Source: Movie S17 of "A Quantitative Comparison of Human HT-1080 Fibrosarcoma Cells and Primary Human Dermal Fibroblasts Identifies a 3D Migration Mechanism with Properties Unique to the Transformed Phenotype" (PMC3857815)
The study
The authors compare HT-1080 human fibrosarcoma cells with primary human dermal fibroblasts, looking at shape, adhesion and migration on 2D surfaces and inside 3D gels. The 3D gel ("synthetic ECM") is a poly(ethylene glycol) hydrogel with crosslinks that matrix metalloproteinases can cut and RGD peptides for cell adhesion.

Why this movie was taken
It is a close view of HT-1080 behaviour during migration in the gel (shear modulus 220 Pa, 1000 µM CRGDS peptide). No drug treatment is stated. It is a single greyscale panel that appears to be transmitted light, with no fluorescent marker; the text does not say whether it is one focal plane or a projection. Other round or out-of-focus objects in the field are not identified. Frames are 15 min apart, 47 in all, and the printed clock (Hr:Min) runs from 00:00 to 11:30. Scale bar 50 µm. The gel was fixed and stained with DAPI right after the last time point; that staining is not in the movie.

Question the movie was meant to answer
How do the shape, position and organisation of a migrating HT-1080 cell change over about 11.5 h in this gel?

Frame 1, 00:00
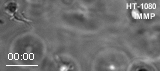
An HT-1080 fibrosarcoma cell sits enclosed in a nanoporous PEG hydrogel, and to move it has to make its own path. Integrins can grip the tethered RGD peptides, actin polymerisation can push out protrusions, and actomyosin contraction can pull the cell body after them. In gels of this kind the mesh is far smaller than a cell, so matrix metalloproteinases normally have to cut the crosslinks first; in a companion movie of the same gel, HT-1080 cells given an MMP inhibitor stay almost where they were while control cells scatter. At 220 Pa the gel is soft and probably also yields somewhat to pulling and squeezing. The movie asks how cells coordinate these steps over 11.5 h.

At the start, a thin, branched outline lies against a compact, rounded body about 15–20 µm across. The branches reach roughly 30 µm into the gel toward the middle of the field, and a short arm points the opposite way. This could be one polarised cell whose rounded body carries protrusions, or a slender, branched cell touching a round neighbour; the short opposite arm and the outline enclosing the branches slightly favour two bodies, and movement will tell. No marker shows a nucleus. A second, bright object at the lower edge also seems to carry short processes, while the ringed objects are probably cells at other depths. Adhesion and proteolysis are inferred, since neither is labelled here.

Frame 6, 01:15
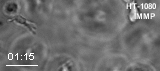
The slender, branched cell and the round body now part clearly, so they are two separate units. By 00:30 the branched part has its own outline and a short arm on the side nearest the round body. At 01:00 a slender body thickens between its arms, and by 01:15 a clear gap separates the two. The round body neither moves nor visibly shrinks, so this is probably not one cell emptying itself into its protrusions. They could be neighbours or recently divided sisters; no division was seen.

The slender cell now spans nearly 50 µm, with forked tips about 10 µm farther from the round body, while its opposite arm persists. It is stretching more than travelling: actin-driven tips probably advance while the other end stays anchored through RGD-bound integrins. The thicker middle could be cytoplasm or the nucleus moving forward, or simply the body coming into focus. The fork may mark competing protrusions testing different paths.

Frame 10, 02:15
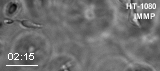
The slender cell is now moving its body as well as stretching. By 01:30 its forked front has collapsed to one process, as if one protrusion had won. By 01:45 the bulk of the cell has become a smooth spindle, and by 02:15 its centre lies roughly 10 µm farther forward. The tip has advanced a similar distance and swung slightly away from its earlier heading. Traction at the front and actomyosin squeezing probably carry the body, and perhaps the nucleus, forward.

The rear does not follow. The cell's own back arm thins to a strand ending in a small bulb about 5 µm farther back, leaving the cell nearly 60 µm long. The bulb could be an anchored tail filling with cytoplasm or a second, opposing protrusion.

The bright cell beside the label sends a tapered process about 15 µm into the gel, so elongation is not unique to one cell. The round cell becomes oval but stays put. No inhibitor is stated for this movie and cells move freely, so proteolysis remains the likely way of making room, though it is not measured here.

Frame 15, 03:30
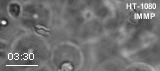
The slender cell completes the rear half of a migration step, but it leaves part of itself behind. Until 03:00 the front creeps forward and the tether to the rear bulb is drawn out to a thread. By 03:15 the thread is no longer visible, and by 03:30 the back of the cell body lies about 20 µm ahead of its 02:15 position, against roughly 12 µm for the tip. The cell is now a compact, roughly 25 µm body, as if stored tension and actomyosin contraction had pulled it in. The bulb, which grew at the end of the cell's own rear arm, stays behind and rounds up. It is therefore probably a shed tail fragment, though a thread too thin or out of focus to see is possible.

The front is splitting as well. A second, parallel prong appears by 02:30–02:45, so the earlier collapse to one protrusion was temporary. By 03:30 the groove between the prongs runs back through most of the body, leaving two side-by-side lobes joined at a common rounded rear. Two fronts pulling without one retracting could tear a cell lengthwise; that is a guess.

The lower cell changes from branched to round and lumpy, perhaps blebbing. The cell beside the label swells, then its process disappears by retraction or defocus.

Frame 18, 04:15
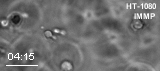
The slender cell divides lengthwise into two bodies, without passing through a mitotic round stage. At 03:45 its two lobes lie side by side with a groove along nearly their whole length. By 04:00 one lobe has slid ahead of the other, and by 04:15 there are two units: a round body about 10–12 µm wide with a small forward knob, and a narrower, two-lobed piece ahead of it. The leading edge has gained roughly 25 µm since 03:30. Ordinary division looks different: in a companion movie of this gel, a dividing HT-1080 cell first rounds to a sphere about 19 µm across and then cleaves into two nearly equal round daughters.

The likeliest reading is therefore fragmentation: one cell whose two protrusive fronts each drew in cytoplasm until the shared rear parted. The printed label fits, since a companion caption uses IMMP (probably independent motile microplast) for motile pieces that split from HT-1080 cells without mitotic rounding. A connection too thin or out of focus to see, or two closely apposed cells, cannot be excluded, and no marker shows which unit holds a nucleus. A tiny bead left at the old rear is probably shed membrane or cytoplasm.

The formerly stationary round cell shifts about 15 µm toward the rear bulb by 04:00, then stops; its darkening may reflect a change in depth. The cell beside the label emerges as a round body, so rounding is occurring elsewhere too.

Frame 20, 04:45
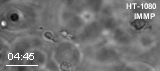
The two units now behave like separately motile bodies, which supports a true split and weakens the idea of one cell squeezing cytoplasm into linked lobes. The front piece advances about 5 µm by 04:30 and a further 8 µm or so by 04:45, while the main mass of the rear unit barely moves, so the gap between them widens to roughly 10 µm with no visible bridge. The rear unit is reorganising rather than resting: its forward knob becomes a tapered process, giving a teardrop about 20 µm long, as if actin-driven protrusion were starting a new step before the body follows. Each piece has evidently kept enough of the motility machinery to polarise by itself, even if one lacks a nucleus. There is precedent: when a migrating C. elegans leader cell fragments, the enucleate piece keeps integrin and can lead tissue outgrowth (PMC10723291). Here the rear unit is rounder and wider, so it more probably holds the nucleus, but that is a guess.

The cell beside the label loses its round outline and shows a process reaching about 10 µm into the gel, so its rounding was probably temporary. Several objects switch from bright to dark together at 04:30, including the bead, so this probably reflects refocusing.

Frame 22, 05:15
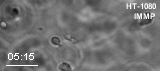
The rear unit now carries its main mass into the space its process had opened, completing the step begun at 04:45. Its body advances about 12 µm by 05:00, then only 2–3 µm by 05:15, ending round, about 14 µm across, near where the process tip had been, with a small knob still at the front. This burst and slowdown fit contraction moving the body after a protrusion; prior proteolysis or simple yielding of the soft gel could have made room. The bead behind stays put, so field drift cannot explain the advance.

The front unit moves mainly after 05:00, by about 6 µm, keeping two lobes joined by a narrow waist. It may be squeezing through a constriction or blebbing. The gap between the units narrows, yet they move on roughly parallel, offset paths, so the rear unit is not clearly following its neighbour's track.

The cell beside the label shifts about 10 µm and its process disappears from view, partly hidden. The dark round cell also shifts and becomes asymmetric, though defocus obscures its shape.

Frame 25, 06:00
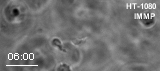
Both migrating bodies are building new protrusions, but in different directions. The rear unit, having just moved its body, starts another step: its front knob lengthens slowly until 05:45, then reaches about 9 µm farther by 06:00. The body advances only 2–3 µm, so this is again protrusion first, probably driven by actin polymerisation, with the body waiting for grip or for more room.

The front unit draws its two lobes into one smooth oval by 05:30. That favours a single cell with a reversible constriction or bleb over two touching bodies. By 05:45 it sends out a forked front, and by 06:00 it is a thin, branched form about 25 µm long, its tip roughly 17 µm beyond the 05:15 edge. The compact-to-branched switch takes about half an hour; defocus may hide some of its bulk.

The headings now diverge, further evidence against the rear unit following its neighbour's track. The cell beside the label rounds up again. The small round body at the field's edge fades from view, perhaps by changing depth.

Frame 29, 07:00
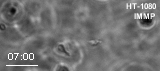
The two migrating bodies are repeating the same step, but the front unit cycles faster. By 06:15 it has drawn its rear forward about 10 µm and contracted from a branched form to a short oval with a small forked front. The tip then extends about 10 µm by 06:30 while the rear holds, and by 07:00 the rear has caught up. Its centre travels roughly 24 µm in the hour, probably through alternating actin-driven extension and actomyosin retraction. It also turns away from the line of its 06:00 tip, so that protrusion did not fix its path.

The rear unit's body stays put until 06:30, its process already extended, then moves about 8 µm by 06:45 and slows again. This second burst supports a wait for grip, or for matrix to be cut or to yield. Its process persists, so it stays teardrop-shaped.

The small round body at the field's edge comes back into focus, supporting a change in depth rather than loss. The cell beside the label stays rounded.

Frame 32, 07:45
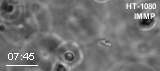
The rear unit completes its largest body shift since becoming separate, by pouring its mass into the process it had already laid down. By 07:15 the neck has thickened and the body has moved about 4 µm. A round body with a small front knob follows by 07:30, and by 07:45 it is a smooth sphere about 14 µm across, centred near the 07:00 process tip, about 18 µm from where it began. Actomyosin contraction probably drives cytoplasm, and perhaps the nucleus, through the narrow opening. This time no new process is visible, so it may be pausing, protruding in depth or, less certainly, rounding for mitosis.

The front unit advances about 15 µm. By 07:15 a narrow waist divides it into two lobes; by 07:30 most of its bulk lies ahead of a small rear knob, consistent with squeezing through a constriction. It then re-elongates to about 20 µm.

The dark round cell drifts about 8 µm away from both, so movement here is not in one shared direction.

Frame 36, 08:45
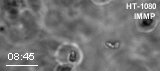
The rear unit ends its rounded pause by polarising again, now along a new axis. It drifts about 5 µm forward by 08:30 while staying compact. A cleft opens on one side at 08:15, a small knob sits there by 08:30, and by 08:45 the body has become a teardrop roughly 18 µm long. The knob points almost at right angles to the recent drift, away from the cell at the lower edge. Actin-driven protrusion or a bleb could start this turn; an easier path in the gel might explain the direction, but that is a guess. Respreading without dividing makes mitotic rounding less likely than a pause.

The front unit advances about 12 µm in bursts, around 08:15 and 08:45, barely moving in between. It passes from a tapered form to two lobes with a narrow waist, shortens, then becomes a bent, lobed body. The repeated waist again fits squeezing through constrictions, with blebbing still possible.

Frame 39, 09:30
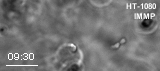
The rear unit carries its turn through: its bulk now moves along the axis marked by the 08:45 knob, so that side protrusion became a new leading edge. The body shortens by 09:00, then advances steadily, about 4–5 µm per frame and 14 µm in all, ending curved and compact near the ringed halo's edge. Actomyosin contraction probably drives it, but overlap with the defocused ring makes its final shape unreliable.

The front unit separates protrusion from body transport more clearly. Between 09:00 and 09:15 its rounded body barely moves while a thin, branched process extends about 7 µm; by 09:30 a lobe fills the former process tip, joined to the rear lobe by a narrow waist. Mass passing through a slender path strengthens the constriction reading over simple blebbing, although no nucleus or pore is labelled.

The dark cell at the lower edge also shifts about 15 µm, fastest after 09:15, while the cell beside the label stays round and still.

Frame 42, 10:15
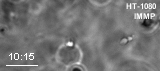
The front unit completes another step, and this time its waist travels with it. By 09:45 a thin tip reaches about 5 µm ahead while the body creeps. Most of the body's movement then comes by 10:00, about 8 µm, leaving a tapered tail that has shortened by 10:15 as a new fine tip appears. Actin-driven extension followed by actomyosin retraction probably explains the sequence. Both lobes and the waist advance roughly 13 µm together, and the rear lobe does not empty into the front one. A single fixed opening in the gel should hold the waist in place, so this weakens the constriction reading I favoured at 09:30. A contractile band carried by the cell fits better; successive narrow passages, or two linked bodies, remain possible.

The rear unit moves about 9 µm, mostly before 10:00, then stalls as a compact body, possibly with a small new protrusion. The dark lower cell becomes more circular, through rounding or a change in depth.

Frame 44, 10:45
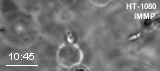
The front unit takes another step, and this time its waist disappears and then re-forms. By 10:30 front and rear have each advanced only 3–4 µm, but the two lobes have merged into a smooth rod with a narrow tail. By 10:45 the rear has moved a further 9 µm and the tip about 7 µm, and a new waist sets off a small front lobe. A body that can smooth out and pinch again is hard to reconcile with two linked pieces. It favours one body with transient cortical contraction, with brief squeezes through narrow passages still possible.

The rear unit's stall at 10:15 was a prelude to protrusion. By 10:30 it stretches and splits into two short prongs; by 10:45 one slender process leads, giving a cell about 20 µm long. The body follows by roughly 9 µm and clears the ringed halo, so its shape is now more reliable. Competing actin-driven protrusions, then contraction, would explain this.

Beside the label, a second dark, elongated shape appears at 10:30 between the round neighbour and the field's edge. It could be a process from that cell or another cell arriving, and defocus prevents a choice.

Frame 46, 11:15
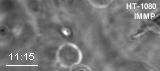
The rear unit completes one more protrude-then-pull step. By 11:00 its slender front has lengthened about 6 µm as two fine, parallel prongs, while the rounded body moves only 2–3 µm. The earlier choice of one leading process was therefore temporary, or the two lines are edges of a single process. By 11:15 the body has moved roughly 10 µm into that space and shortened to a compact oval about 15 µm long, with a small front knob. Actin-driven extension followed by actomyosin contraction probably explains this.

The front unit creeps about 3 µm as a waisted, lobed body until 11:00, then becomes a thin form at least 25 µm long by 11:15. Its rear barely moves while its tip reaches the outline of the shapes beside the label. They may be touching, but overlap in depth would look the same and hides the true tip.

By 11:00 the round neighbour and the dark shape nearer the field's edge form one elongated, angular outline, and by 11:15 the dark mass lies at the edge, with only a faint patch where the round body was. The neighbour may have spread and moved its bulk toward the edge, or it may have left focus while a second cell came in.

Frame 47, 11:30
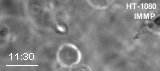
The rear unit moves its body again without pausing, and this time it keeps a leading process while the body travels. Its bulk advances about 9 µm, while its front tapers into a thin extension into the gel, leaving a teardrop close to 20 µm long. The ringed object beside it stays put, so this is not field drift. Actin-driven protrusion and actomyosin contraction probably overlap here, rather than strictly alternating.

The front unit's rear end advances only about 3–5 µm. Its body stays extended, roughly 25 µm, but now looks beaded. This could be cortical contraction or blebbing, though the accompanying bright-to-dark change suggests a focus shift. The dark mass at the field's edge now looks round, but it lies almost 20 µm from where the label's neighbour sat at 10:45, so it is either that cell relocated or a second one. A faint dark knob lies between it and the front unit, and contact remains unproven.

The movie ends with both units still polarised, more than seven hours after they parted, so a piece of an HT-1080 cell can apparently keep cycling through extension and shortening for that long. Whether one of them lacks a nucleus is what the endpoint DAPI stain could settle; proteolysis remains untested here.

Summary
An HT-1080 cell migrating in this gel breaks into pieces, and two of them go on migrating independently. A slender cell stretched to nearly 60 µm by 02:15, then its tail thinned and parted (03:15), leaving a rounded tail bulb behind. Its front forked from 02:30; the groove ran back through most of the body by 03:30, and by 04:15 two separate units were visible, with no mitotic rounding. Both then repeated one cycle: a thin protrusion enters the matrix, the body moves into that space, and the rear releases. The front unit cycled between branched, two-lobed and rod-like forms, travelling about 125 µm net by 11:30. The rear unit moved in bursts (04:45–05:15, 07:00–07:45), paused as a sphere at 07:45, turned from 08:45, and ended only about 20 µm from its 04:15 position. Actin polymerisation, RGD-bound integrins and actomyosin contraction probably drive the cycle; none is labelled. In companion movies of the same gel, cells given an MMP inhibitor or blebbistatin change position much less than controls, so proteolysis and myosin II matter in this system.

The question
Largely answered for shape and position: the cell elongates, leaves its tail, splits lengthwise and becomes two bodies that lengthen, fork, pinch and shorten while advancing, at roughly 17 µm/h net for the front unit. Protrusion preceding body movement shows best at 04:45–05:15, 05:45–06:15, 07:00–07:45 and 10:45–11:15. Organisation is only partly answered: front–rear polarity is visible, but nuclei, actin, adhesions and matrix cleavage are not. The printed label, IMMP, is used in a companion caption for motile cell fragments, and probably stands for independent motile microplast; it does not refer to an MMP treatment. It supports fragmentation over division, but the frames do not show which unit, if either, lacks a nucleus. Defocus, overlap and 15 min intervals blur the exact moment of separation and the final contact beside the label.

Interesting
1. One cell becomes two motile units (02:30–04:15). The lengthwise cleft, the lack of rounding and the label favour fragmentation; a dividing HT-1080 cell in a companion movie first rounds into a sphere. In another companion movie a similarly splitting HT-1080 cell draws its pieces back together, so failure to retract a competing protrusion may be the deciding step (a guess). Fairly confident in the split, less so in its cause. The endpoint DAPI could show whether one unit is anucleate; live nuclear and membrane labels with z-stacks would show how the bridge breaks.

2. The two units differ in persistence: the narrower front one keeps a nearly straight course, while the rounder rear one turns back (08:45–11:30). If the front unit is the anucleate piece, it migrates well without a nucleus to squeeze through the mesh; gel structure or polarity stability could also explain it. I am confident in the paths, but two units prove little. Tracking many fragments and whole cells with nuclear labels and embedded beads would separate these.

3. The front unit's waist travels with it (09:30–10:15), then vanishes and re-forms (10:30–10:45). A transient cortical band fits better than one fixed pore; moderate confidence. Fast imaging of myosin, nucleus and beads, with blebbistatin or an MMP inhibitor, would distinguish contraction from constriction.

